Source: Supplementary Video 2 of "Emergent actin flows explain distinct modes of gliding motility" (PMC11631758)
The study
The authors ask how actin and myosin are organised in the thin layer beneath the plasma membrane of Toxoplasma, a single-celled parasite that moves by gliding. They track single labelled proteins in live parasites and build a theoretical model of actin filament movement.

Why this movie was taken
It is an example of the myosin speckle imaging. One live extracellular tachyzoite expresses low levels of MLC1-Halo, a light chain of the gliding motor MyoA; no drug treatment is mentioned. The same protein is labelled with two dyes: very sparse Janelia Fluor 549 (10 pM; cyan) shows single molecules, and denser far-red dye (200 pM; magenta) shows the position of the cell. Single panel, TIRF microscopy, which images close to the glass. White arrowheads, added by the authors, point to five molecules. The clock is min:s and runs from 00:00 to 00:05 over 71 frames; the exact frame interval is not stated. Scale bar 2 µm. Which end of the cell is anterior is not labelled.

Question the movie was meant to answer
How do individual MLC1 molecules behave over time in a living parasite?

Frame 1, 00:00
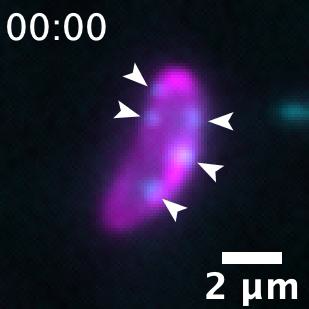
This Toxoplasma tachyzoite, about 6 µm long and gently curved, carries its gliding motor in the narrow space between the plasma membrane and the inner membrane complex (IMC), flattened sacs beneath it. From other work, MLC1 binds the tail of MyoA and, with GAP45, tethers the motor in this space, while the complex is held to the IMC through GAP40 and GAP50. MyoA pushes short actin filaments along, normally rearward. Filaments coupled to surface adhesins that grip the substrate drive the cell forward.

This works best if the motors are held in place while actin moves, so the test is whether single MLC1 molecules stay put, diffuse or travel.

At the start, five marked MLC1 speckles are spread along the body, mostly near its margins, so the sampled motors are not confined to one end. The denser MLC1 label fills the cell outline but is stronger at one tip and along part of the convex flank; this could reflect more motor or closer contact with the glass. A spot well outside the cell is probably stuck dye or debris. One frame cannot show whether the parasite is gliding, or whether its motors are anchored.

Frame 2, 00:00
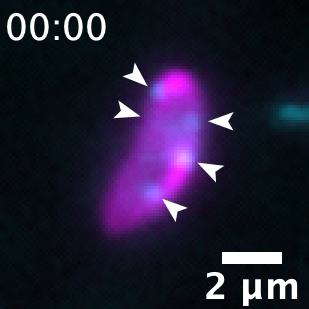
Most of the sampled motors are holding their positions on the parasite, as expected if MLC1 tethers MyoA in place. In under a second, four of the five marked speckles remain beside their arrowheads, keeping nearly the same spacing. Their slight common shift, about 0.1 µm, matches that of the cell outline, and the spot outside the cell shifts a little the same way, so drift is more likely than gliding or motors travelling along the cortex.

The exception is the second molecule on the concave flank, whose signal has gone with no clear speckle displaced nearby. Its dye may have bleached or blinked, or the molecule may have come loose and diffused too fast to form a sharp spot; one disappearance cannot separate these. The speckle opposite is dimmer and more spread out, which could be early mobility or just photon noise. So far, stable anchoring fits most of these molecules, but the interval is too short to show how long it lasts.

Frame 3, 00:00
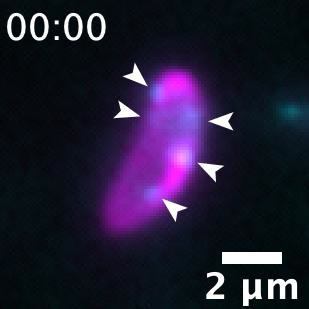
The sampled motors are still held in place, and the molecule that seemed lost on the concave flank may never have left. A weak MLC1-Halo signal is back beside its arrowhead, which fits a tethered molecule whose dye blinked or dimmed better than permanent bleaching or escape by diffusion. It is faint, though, and a different molecule arriving at the same place cannot be excluded.

The speckle on the opposite flank is more distinct again, so its earlier dimming was probably photon noise rather than the start of mobility. Its centre lies about 0.2 µm nearer the closest tip, but with so weak and broad a spot this may be localisation error or slight local give in the tether. The other three molecules hold position within about 0.1 µm, with no common direction, and the cell outline has not advanced. Nothing here shows motors being carried along the cortex, although the interval is still under a second.

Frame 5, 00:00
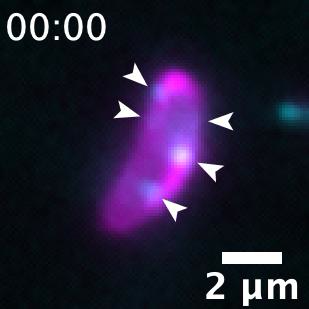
Three of the sampled motors still look firmly tethered: the MLC1 molecules beside the brighter tip, midway along the convex flank and nearest the dimmer end stay within about 0.1 µm of their places. The parasite's outline has not advanced either, so nothing suggests that motors are travelling or that the cell is gliding.

The other two molecules are less certain. The second one on the concave flank is only a trace at its site, so its signal hovers near detection and cannot show whether it is bound. The one opposite has lost its compact spot, leaving a faint haze that extends toward the bright speckle farther along the same flank. My earlier preference for photon noise was too firm: blinking remains possible, but so does a loosely held motor moving enough during the exposure to blur. The haze is too weak to show a path. If the molecule is still tethered, a sharp spot should return at the same site.

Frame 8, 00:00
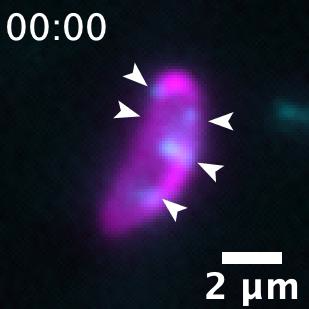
The motor on the convex flank that had lost its compact spot does appear to be held in place: a distinct MLC1 speckle has returned within about 0.2 µm of its site and stayed there, as a tethered molecule would. Blinking or dim emission now explains the earlier haze better than escape, though a replacement molecule is possible.

The main change is beside the mid-flank molecule. A bright MLC1 signal appears about 0.5 µm inward and toward the brighter tip, while weaker signal persists at the original site. With both sites lit together, a second molecule, newly fluorescent or just arrived by diffusion and bound, is more likely than the first one travelling. Release and rebinding, with the residual glow coming from another molecule, cannot be ruled out.

The second concave-flank molecule flickers faintly at its site and is now undetectable. The other two hold position, and the parasite has not glided.

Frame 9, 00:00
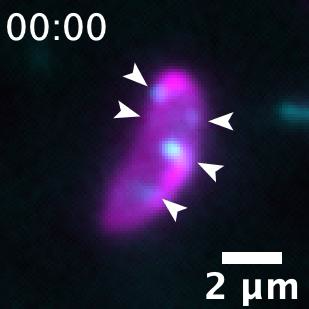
The newly lit MLC1 molecule inward of the mid-flank site now behaves like a tethered motor. Its speckle is brighter and more compact and stays within about 0.1 µm of where it appeared, whereas a freely diffusing molecule would blur or vanish.

The original mid-flank site has not emptied. It is dimmer than before the neighbour lit up, by roughly a third, but it keeps about the same signal while the neighbour brightens by more than half. A motor that had detached and re-anchored about 0.5 µm away would have left its old site dark, so two molecules remain the better reading, although the two spots overlap and the residual is hard to measure. No path between the sites suggests steady transport along actin.

The molecule beside the brighter tip is sharper at its site, while those opposite and nearest the dimmer end are weaker but in place. The second concave-flank molecule remains undetectable, and the parasite has not glided.

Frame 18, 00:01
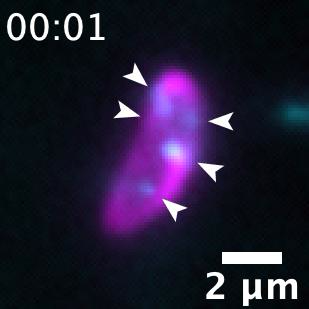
The anchored motors keep their places past the one-second mark, and the mid-flank pair now shows itself as two molecules. The inward neighbour holds its site within about 0.2 µm, broadens as it dims, then goes dark for a single exposure, leaving a compact MLC1 speckle at the original mid-flank site; in the next exposure the neighbour is bright again in its own place. That is how a tethered motor with a blinking dye would look beside a second tethered motor.

The second concave-flank molecule, undetectable in my last note, returns faintly, becomes a distinct speckle near its marked site for two exposures, then is lost again, which makes permanent bleaching unlikely. The molecules opposite it and nearest the dimmer end stay near their sites.

Something new happens in the tip-side half just after one second. Its total MLC1 signal rises by about a fifth, and a faint arc joins the tip-side and opposite sites before a bright spot forms about 0.5 µm from the tip-side site, toward the dimmer end. An additional, loosely held or diffusing molecule could smear and reappear like this; several bound molecules blinking in turn are the alternative. The parasite itself has not glided.

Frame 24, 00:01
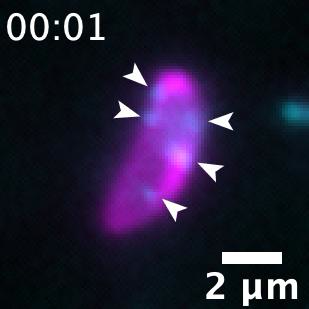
A mobile MLC1 molecule now seems to be moving among the anchored motors in the tip-side half. After a haze fills that half, the extra signal alternates from one exposure to the next between an arc over the tip toward the convex flank and a bright, elongated patch along the concave flank, then appears beside the second concave-flank site. Its centre shifts by about 0.2 to 0.6 µm per exposure, roughly 0.08 s, and repeatedly reverses. That resembles one molecule diffusing over the cortex more than a motor carried steadily along actin. Bound molecules blinking alternately could mimic it, but would have to be well timed. The tip-side speckle that I saw stretch was therefore probably this visitor passing its site.

The mid-flank pair stays put meanwhile: the original site and its inward neighbour are lit together as one elongated signal for several exposures, then the neighbour dims, leaving the brighter spot nearer the arrowhead. The second concave-flank site is lit again, though the visitor may be adding to it. The one opposite is broad, and the one nearest the dimmer end wanders by about 0.2 µm without net travel. The parasite has not glided.

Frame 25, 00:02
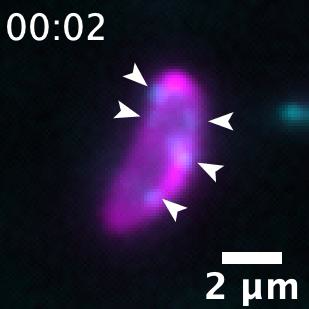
By the two-second mark, the sampled motors have neither travelled along the cortex nor spread out, so tethering has now outlasted the time in which transport should have shown. In vitro, MyoA moves actin at around 5 µm/s, so an MLC1 molecule riding on a filament at that speed could have crossed this 6 µm parasite by now. Instead, the molecules beside the brighter tip and nearest the dimmer end are clearer at their sites, the latter within its earlier wander of about 0.2 µm.

At mid-flank, MLC1 signal again covers both the original site and the inward one, about 0.5 µm apart, which adds support for two anchored molecules with fluctuating dyes. The second concave-flank molecule and the one opposite have faded to faint traces, too weak to show whether they remain bound. The haze between them has also thinned, as an unbound or out-of-focus pool might. The parasite has not glided, so these motors are probably not producing net movement here.

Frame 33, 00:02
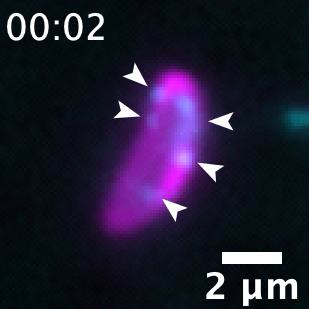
The inward neighbour of the mid-flank motor now appears to leave its place, having held it for about 1.5 s, while the mid-flank motor itself keeps a compact speckle within about 0.1 µm of its site. The neighbour's old position goes dark and a spot shows about 0.7 to 0.8 µm from the mid-flank motor, toward the brighter tip. In the following exposures MLC1 signal spreads along the convex flank, at times as an arc running over to the tip-side site. It then gathers into a bright spot about 0.5 µm tipward of the marked opposite site, with a fainter band behind it.

A released molecule diffusing fast enough to smear within one exposure fits this best. Because signal repeatedly appears on both sides of the opposite site at once, it does not trace a single path as steady carriage along actin would; more than one mobile molecule, or tethered neighbours blinking in turn, could also contribute. The bright spot's persistence for two exposures suggests that a mobile molecule can be held briefly.

The second concave-flank molecule faintly reappears at its site. The one nearest the dimmer end brightens, then fades, without net travel. The parasite has not glided.

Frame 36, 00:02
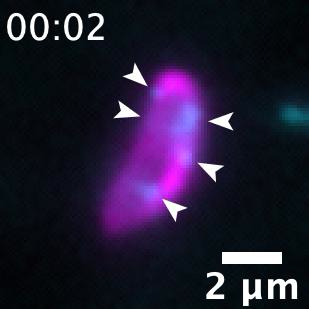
The bright spot on the convex flank behaves like an MLC1 molecule caught for a moment and then released. It stays within about 0.1 µm of the same place for the first two exposures, tipward of the opposite site, while a second patch brightens beside it. Its brightest part then shifts about 0.4 µm back toward the marked opposite site.

Steady carriage along actin would not be expected to pause and turn back like this, so transport is unlikely. A diffusing molecule that binds briefly and moves on fits well; tethered neighbours whose dyes fluctuate remain possible, because the two patches overlap.

The mid-flank molecule fades sharply but leaves a weak spot within about 0.1 µm of its site, so dimming is more likely than departure. The molecule nearest the dimmer end keeps its site but varies from a clear speckle to a stretched one. The second concave-flank molecule fades out again, and the one beside the brighter tip is weak but in place. The parasite has not glided.

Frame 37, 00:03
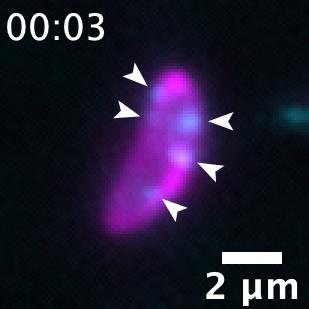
At three seconds, the mid-flank motor has recovered much of its brightness, which supports my reading that it had dimmed rather than left. Its MLC1 speckle is bright again within about 0.15 µm of where the weak spot remained, as a tethered motor with a fluctuating dye would appear.

At the site opposite the concave-flank molecules, the uneven, elongated signal has become one bright, round speckle beside its arrowhead, brighter than at the start. A mobile molecule settling next to the motor already marked there could explain both the rounding and the extra brightness; a brighter phase of the resident dye could too. The two convex-flank speckles are now about 1.2 µm apart with little signal between them, so the mid-flank motor's inward neighbour is absent, and it may be what has arrived, although bleaching cannot be excluded.

The molecule beside the brighter tip is clearer in place, and the second concave-flank one returns as a faint trace. The one nearest the dimmer end weakens without moving. All five sites still carry signal, though replacement by other molecules cannot be excluded where signal vanished. The parasite has not glided.

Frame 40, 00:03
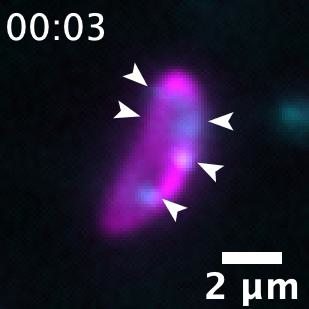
The motor nearest the dimmer end gives the clearest sign of lasting tethering here: its MLC1 speckle, weak at the three-second mark, brightens steadily and sharpens within about 0.15 µm of the same place. The mid-flank motor also holds its site within about 0.1 µm.

Closer to the brighter tip, the signal that had gathered at the opposite site does not stay. It first shifts about 0.35 µm inward, away from the convex margin, then appears as an arc joining the opposite and tip-side sites, and finally fades to a haze at the opposite site and a trace at the tip-side one. A mobile MLC1 molecule that had paused there and diffused off would smear this way within single exposures. Flickering bound neighbours could also give an arc, but the signal moves inward and then over the tip, which does not look like one motor carried along actin.

The second concave-flank molecule is undetectable again, and the parasite has not glided.

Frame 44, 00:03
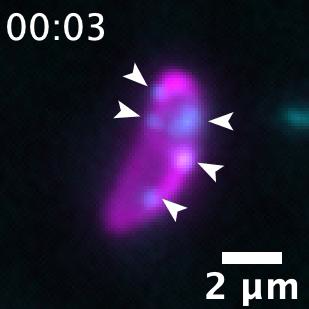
All five marked sites carry MLC1 signal again, so motors that had seemed lost look more like tethered molecules whose dyes fluctuate. The second concave-flank molecule shows this best: it reappears, disappears, then returns within about 0.1 µm of the same place. With so few MLC1 molecules carrying this dye, repeated arrival of different labelled ones at that spot is unlikely, though not excluded. The tip-side molecule also sharpens at its site.

The opposite site remains harder to read. Its haze condenses into a speckle, lengthens toward the brighter tip, then becomes brighter and broad, spreading inward toward the dimmer end. Such a reversal does not fit steady carriage along actin. A loosely held motor or flickering neighbours could cause it, and the extra brightness slightly favours more than one molecule.

The mid-flank and dimmer-end motors stay within about 0.15 µm of their positions, and the parasite has not glided.

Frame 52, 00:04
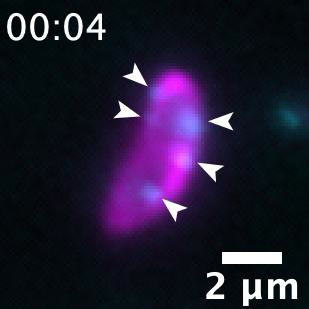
By the four-second mark, most sampled motors are still within about 0.2 µm of their sites, which argues against free diffusion as well as transport for these molecules. Even a slow membrane protein diffusing at 0.1 µm²/s would typically wander more than 1 µm in four seconds. The mid-flank MLC1 molecule shows tethering best, staying visible throughout; the one nearest the dimmer end also persists, with brief dimming.

The extra, mobile signal behaves differently. It lights a patch along the concave flank between the tip-side and second concave-flank sites, spreads as a haze across to the opposite site, and then a compact speckle remains at the tip-side site. From that exposure on, total MLC1 signal in the tip-side half is about an eighth lower and the arcs and patches along the concave flank stop. A mobile molecule bleaching, or leaving the thin layer imaged, would explain this.

The opposite site then gathers into a round speckle near its arrowhead, as a bound motor would once its visitor had gone. The spot outside the cell also varies in shape and shifts about 0.2 µm, so shifts that small should not be read as slack in the tether. The second concave-flank molecule remains a fleeting trace, and the parasite has not glided.

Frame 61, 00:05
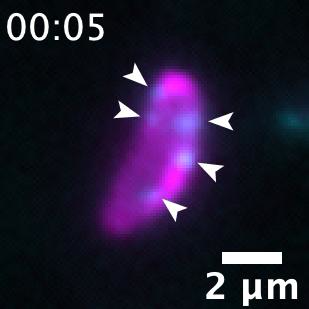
At the five-second mark, the sampled motors are still where they started, so tethering lasts for seconds in this parasite. The mid-flank MLC1 molecule brightens and then dims slightly within about 0.15 µm of its site. That site lies at the tipward edge of the convex stretch where the denser MLC1 label is strongest, the peak being about 0.5 µm nearer the dimmer end. Motors may be clustered along this stretch, although the label could be brighter simply because the membrane lies closer to the glass. The molecule nearest the dimmer end persists until it weakens and stretches in the latest exposure, too briefly to count as movement.

The opposite site lengthens toward the mid-flank motor, fades to a haze, then re-forms a speckle within about 0.2 µm of where it began. Its repeated return favours a bound motor with a fluctuating dye, or passing unbound MLC1, over transport.

The tip-side molecule blinks out for one exposure, returns as a sharp speckle in the next and then weakens. The second concave-flank trace is faint but now present in place in most exposures. The parasite has not glided; with actin unlabelled, whether filaments are moving past these motors is unknown.

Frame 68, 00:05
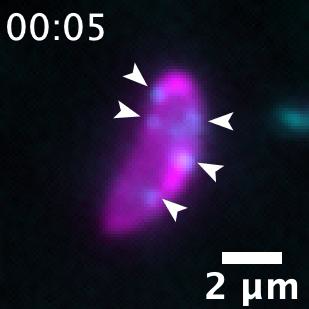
The motor nearest the dimmer end has not moved off: its MLC1 speckle, stretched in my last note, becomes compact again within about 0.15 µm of the same place and stays there through several rises and falls in brightness. That is how a tethered motor with a fluctuating dye should behave. The mid-flank molecule also persists within about 0.1 µm, somewhat dimmer, and the tip-side one sharpens at its site. The second concave-flank molecule stays faintly visible beside its arrowhead, drops out for a single exposure and is back in the next, as a dim or blinking dye on a tethered motor would.

The opposite site again behaves differently. Its signal lengthens inward toward the mid-flank motor, tightens at the margin, fades to haze, then returns as two weak patches about 0.6 µm apart. Two patches lit together suggest more than one MLC1 molecule there, perhaps a tethered motor with a flickering or loosely bound neighbour, and the back-and-forth argues against steady carriage along actin. The parasite has not glided.

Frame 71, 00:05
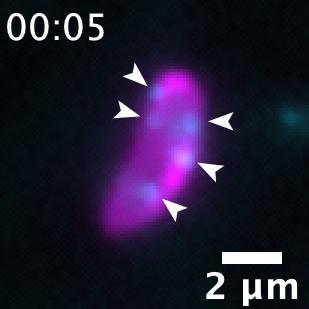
As the recording ends, MLC1 still marks all five sites, so the movie as a whole supports motors anchored beneath the membrane for nearly six seconds. The mid-flank molecule remains within about 0.1 µm of its place. The one nearest the dimmer end stretches inward, tightens and stretches again, with only about 0.2 µm net shift, no more than its earlier wander.

The three molecules in the tip-side half fade together for one exposure, then return near their sites. The denser MLC1 label at that end does not dim with them, so the tip has probably not lifted from the glass; dyes that happen to be dark or dim together are more likely. At the opposite site, the two patches give way to haze and then one broad speckle near the arrowhead, so its neighbour still cannot be identified as bound or diffusing.

None of the marked molecules shows sustained transport, and the parasite has not glided. This fits fixed motors past which actin could move, but actin is unseen, and motors beyond this sparse sample may behave differently.

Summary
From other work, MLC1 binds the tail of MyoA and is thought to help hold this motor between the plasma membrane and the inner membrane complex (PMC8265671). Anchored motors can then push actin filaments rearward, and filaments coupled to gripping adhesins drive the parasite forward. Sparse labelling shows five marked MLC1 molecules on both flanks of one tachyzoite at 00:00. Within the first second, the second concave-flank molecule disappears and later returns faintly, while an unmarked molecule lights up about 0.5 µm inward of the mid-flank one and holds its place for about 1.5 s. From 00:01 to just before 00:04, extra MLC1 signal in the tip-side half moves between arcs over the tip, patches on the concave flank and the convex flank, pausing briefly, then drops away. Around 00:02 the inward neighbour also leaves its site. The marked molecules stay mostly within about 0.2 µm of their starts to the end, nearly six seconds. Their brightness fluctuates strongly, probably because of dye blinking and noise; the denser label changes little at these sites, so varying distance from the glass is a less likely cause. The parasite never glides, and actin is unlabelled.

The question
Individual MLC1 molecules mostly stay in place for nearly six seconds, with no sustained transport, while a minority appear mobile and only briefly held. The movie answers this partly: clearly for the mid-flank molecule and the one nearest the dimmer end, which recur at their sites throughout. The tip-side and second concave-flank molecules recur in place but vanish between, so replacement by other molecules is not excluded. The opposite site is ambiguous, because mobile signal repeatedly merges with it. By contrast, in the companion actin movie an actin speckle travels about 2 µm in one direction in under a second (about 2.4 µm/s), so directed motion of that kind would have been seen here. One non-gliding parasite cannot show whether motors stay fixed during gliding, or that actin moves past them.

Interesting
1. The mobile signal shifts by up to about 0.7 µm between exposures about 0.08 s apart, smears within exposures and reverses, which looks like diffusion rather than carriage along actin. It may be MLC1 that is not anchored, exchanging with tethered motors, and it was seen only in the tip-side half. Confidence is moderate, because bound molecules blinking in turn could mimic it; faster imaging, sparser labelling and fixed parasites as a blinking control would separate these.

2. The denser MLC1 label is strongest at one tip and along a stretch of convex flank between the mid-flank and dimmer-end sites. Motors may be clustered there, or the membrane may lie closer to the glass. I am unsure; comparing MLC1 with a uniform membrane marker in the same TIRF field would separate these.

3. The motors are in place, yet the parasite does not advance. I am confident about the lack of advance, not its cause: actin may be sparse or disorganised, adhesins uncoupled, or motors inactive. Imaging single actin and MLC1 molecules together, before and during gliding and with actin-perturbing drugs, would test this.

